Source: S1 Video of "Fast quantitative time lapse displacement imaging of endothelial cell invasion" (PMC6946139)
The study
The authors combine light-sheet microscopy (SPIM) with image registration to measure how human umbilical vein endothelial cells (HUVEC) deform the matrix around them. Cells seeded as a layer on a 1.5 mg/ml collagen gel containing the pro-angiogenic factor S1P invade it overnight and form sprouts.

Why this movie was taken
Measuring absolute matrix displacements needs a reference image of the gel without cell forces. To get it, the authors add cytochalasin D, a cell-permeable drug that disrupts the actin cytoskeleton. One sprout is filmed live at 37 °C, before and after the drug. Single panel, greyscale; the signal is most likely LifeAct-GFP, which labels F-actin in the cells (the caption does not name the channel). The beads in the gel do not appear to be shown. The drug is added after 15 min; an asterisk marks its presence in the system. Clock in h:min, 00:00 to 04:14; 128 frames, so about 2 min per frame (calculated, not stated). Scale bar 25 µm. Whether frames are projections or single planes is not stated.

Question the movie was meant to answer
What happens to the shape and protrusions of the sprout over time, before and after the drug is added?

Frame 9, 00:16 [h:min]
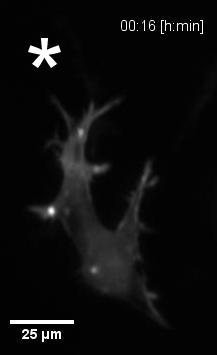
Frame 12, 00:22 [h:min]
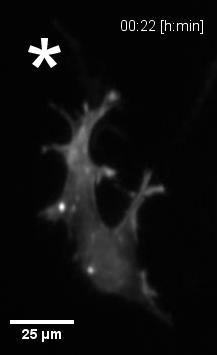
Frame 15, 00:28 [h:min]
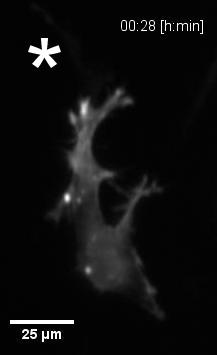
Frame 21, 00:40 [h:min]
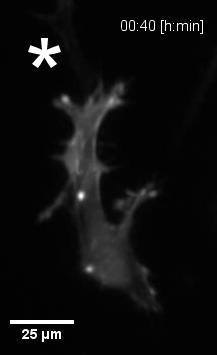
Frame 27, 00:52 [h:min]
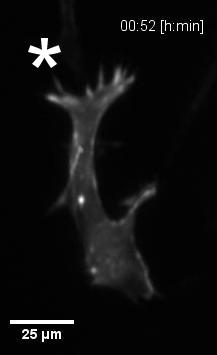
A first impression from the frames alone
Arrest is delayed by nearly two hours and comes in gradually. Seen: tip turnover persists past 90 min of drug, and the layout is nearly frozen only from about 02:08. Known: cytochalasins usually alter actin within minutes to tens of minutes in cultured cells. Inference: diffusion through the gel, rising intracellular drug, or slow depletion of a stable filament pool sets the delay; phototoxicity or declining health is an alternative. If traction follows the same clock, a reference image taken 30-60 min after the drug would still contain cell activity.

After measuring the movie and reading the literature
Drug stops the sprout slowly, as authors showed
After an actin-blocking drug is added to the bath, one filmed blood-vessel sprout keeps moving for over an hour and stops gradually, probably because the drug must first diffuse through the sample, a delay the authors measured and plotted themselves.

What could not be tested comes first: no untreated sprout was filmed raw for 4 h, and drug concentration at this sprout was not measured. The cause below is inferred.

The observation holds in 1 of 1 raw-filmed sprout. Cytochalasin D enters at 15 min. Frame-to-frame change is 0.045 before drug, 0.054 at 17-40 min, 0.028 at 60-80, 0.014 at 80-100, 0.0033 at 120-130 and 0.0013 after 180. With rigid drift removed, the half-way point comes at 45 min; other metrics give 59-65. The last 10% ends at 95-127 min. It is a long fade that starts 16-44 min after drug, with near-arrest around 02:00, rather than two hours of silence. The step at frames 8-9 is not arrest; S5/S6 show a similar jump near 15 min without stated drug, so it may be handling.

The likeliest cause is transport. The authors measured DAPI arrival in this tube: turning points about 35-77 min, average about 60, 5 experiments. In 4 experiments displacement holds until about 55-60 min, then declines past 200 min (S4 Fig). In 1 other experiment with drug at 135 min, displacement falls below 90% of plateau 40 min after drug and below half at 74 min. The delay of gel relaxation thus follows the drug rather than imaging time.

Some measurements point the other way. Shape change falls before the average DAPI turning point. S6 incremental displacement is low within 10-15 min of drug, but it also has quiet spells without drug, so a natural lull or declining health is not excluded. My S5 silhouette measure is insensitive. Absolute displacement must reach zero at its own reference.

The practical warning stands for this set-up: by eye, S4d Fig keeps about 85-100% of plateau displacement 30-60 min after drug. Others wait 30 min at a higher dose, or take image sets 1.5 h apart, in different geometries.

Two by-products. S2 Video matches S1 at the same minute in 8 of 8 tested frames, so it is no untreated control. And slow creep of about 1 um continues after tips stop, but two measures disagree on whether the sprout lengthens.

Verdict: a real observation, already reported and explained in the source paper; only this sprout's shape-change curve is new. Low interest.

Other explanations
1. Slow filament loss or uptake on top of diffusion. For: a fade over more than an hour; bright actin segments persist to the end. Against: rising concentration alone gives a fade. Not separable here. About 15%.
2. Phototoxicity, declining health or natural quiet spells. For: S6 incremental arrows fall without drug, from 0.10 at 40-50 min to about 0.008 at 90-100, back to 0.029 at 120; S8 Fig shows several sprouts quieter after about 75 min. Against: S5/S6 absolute displacement holds to 135 min and beyond, sprouts (iii) and (iv) fluctuate to 120 min or more, and the main movie never revives. S5 silhouette change stays 0.030 without drug, but also hardly falls with drug, so it is no evidence either way. About 12%.
3. Display, drift or focus. Against: the fade survives drift removal and three metrics. About 3%.
The inference that a reference at 30-60 min would still contain cell activity is supported for this set-up: S4d Fig mean is still about 85-100% of plateau at clock 45-75 min (eye estimate, 4 experiments).

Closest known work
Nearest: PMC6946139 (source, opened): same delay, gradual relaxation and diffusion cause. Left as new: only the shape-change curve for this one sprout.
PMC7192581 (opened at its cytochalasin passage): single glioma cells in collagen, 20 uM, waits 30 min; no time course there.
PMC4909212 (passages): MDA-MB-231 in 2 mg/ml collagen, 1.5 h between image sets; no time course in those passages.
PMC11711618 (passages): endothelial sprouts in fibrin, ROCK inhibitor 1 h, kinetics said to be similar to cytochalasin D.
PMC7854660 (passages): drug-made reference states and residual forces or plastic deformation.
PMC12296178 (passages): cytochalasins slow tumoroid migration; no arrest timing there.
PMC7345655 (opened; no cytochalasin match).

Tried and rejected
S2 as untreated control: same recording. S5 silhouette as arrest test: hardly changes after drug, even at a 10-min lag. S6 incremental arrows as arrest test: low after drug but also low in spells before it. S7: rendered surfaces, 30 min, not measured. One logistic arrest time: midpoint ranged from 41 to 104 min with the metric, and the mask fit failed. Late creep as pure drift: rms remains after removing translation (2.95 of 3.65 px at 132 min), but uniform lengthening was not confirmed.

